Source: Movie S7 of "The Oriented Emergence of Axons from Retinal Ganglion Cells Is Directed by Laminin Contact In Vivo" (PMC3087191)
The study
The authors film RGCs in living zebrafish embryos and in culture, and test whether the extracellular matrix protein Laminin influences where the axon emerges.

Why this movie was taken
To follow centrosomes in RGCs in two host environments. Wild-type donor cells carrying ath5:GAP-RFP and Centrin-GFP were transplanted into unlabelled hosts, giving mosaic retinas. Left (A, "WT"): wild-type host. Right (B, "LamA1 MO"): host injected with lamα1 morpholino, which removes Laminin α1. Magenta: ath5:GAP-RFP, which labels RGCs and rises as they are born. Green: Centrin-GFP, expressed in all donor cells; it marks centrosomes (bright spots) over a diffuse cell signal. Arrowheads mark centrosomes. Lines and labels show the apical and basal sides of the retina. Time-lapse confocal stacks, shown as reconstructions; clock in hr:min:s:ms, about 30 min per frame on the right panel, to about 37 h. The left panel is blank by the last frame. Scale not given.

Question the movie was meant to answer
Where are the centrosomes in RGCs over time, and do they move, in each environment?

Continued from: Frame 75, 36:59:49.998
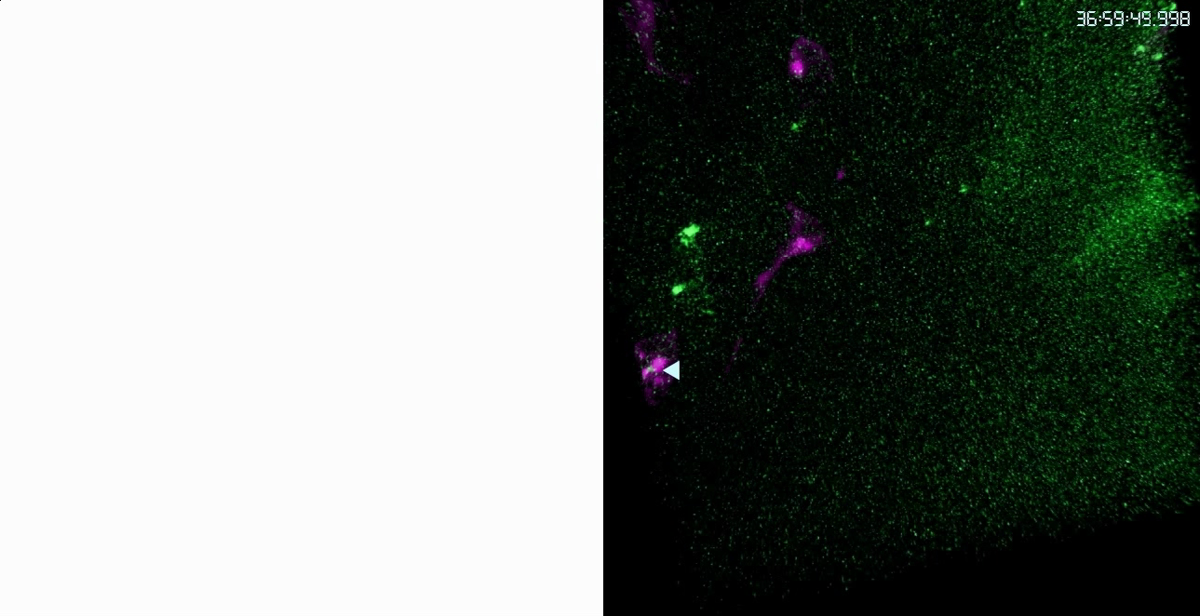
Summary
A newborn RGC must convert its inherited apical-basal polarity into one basal axon, and Laminin appears to stabilise that choice. In the wild-type host, RGCs kept their centrosomes on the apical side of the soma, at the base of apical processes. Thin basal processes, probably axons, appeared within 50 minutes. The left-hand body, probably two overlapping RGCs, lost its long apical processes and by 17 h lay beneath a broad apical arbor, probably dendritic.

In the Laminin-depleted host, centrosomes began near the apical surface. Two stacked donor cells switched on ath5:GAP-RFP, the upper one visible by about 5 h and the basal one from about 7.5 h. The marked centrosome most likely belongs to the basal cell. It descended that cell's apical process and lay at the soma's apical pole from about 12.5 to 16.5 h, as in normal apical retraction [PMC1636330]. It then entered the soma, returned toward the apical pole at 20.5 h, and sat at the basal pole from 21.5 to 31 h. It climbed one flank, was apical by 34 h, and ended central at 37 h. Meanwhile the cell extended and withdrew basal and apical processes without keeping an obvious axon. Laminin loss probably removes the cue that makes one process permanent.

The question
Partly answered. Centrosomes in wild-type-host RGCs stay on the apical side, shifting only locally while marked (0, 6.8 h, to about 15.2 h). In the Laminin-depleted host, the marked centrosome first follows the retracting apical process (11 h), which is normal, then travels on through the soma to the basal pole (21.5, 25, 27.5 h) and back to apical (34 h), ending central (37 h). The abnormal part is what happens after about 17 h. The contrast is clear for these cells. However, only one depleted-host centrosome is followed, and its owner before 11 h is inferred. The panels start at different stages, the wild-type recording ends early, and soma rotation could contribute. Basal processes formed opposite apical centrosomes in wild type, arguing against a required basal centrosome, but no axon was proven in either host.

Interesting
First, a GAP-RFP-rich patch accompanies the centrosome around the soma (25 to 34 h). It may be pericentrosomal Golgi or endosomes, so secretion could reorient too. Moderately confident; film Golgi and Rab11 markers with Centrin.

Second, protrusion and centrosome position seem loosely coupled. A basal process first appeared at 29 h with the centrosome at that pole, but segments ending in a swollen tip were again present at 32.5 h after it had left, and apical processes existed before the centrosome reached their base at 34 h. The centrosome may follow or reinforce outgrowth. Low to moderate confidence with one cell; laser-ablate the centrosome, or give local Laminin contact and time both responses.

Third, two RFP-positive somata stayed joined by a thinning thread until about 28 h. The thread may be the basal cell's remaining apical process, a basal process of the upper cell, or a lingering bridge between sisters, and contact could influence polarity. Low confidence; photoconvert one soma to test cytoplasmic continuity, trace lineage from the division, and cut the thread.

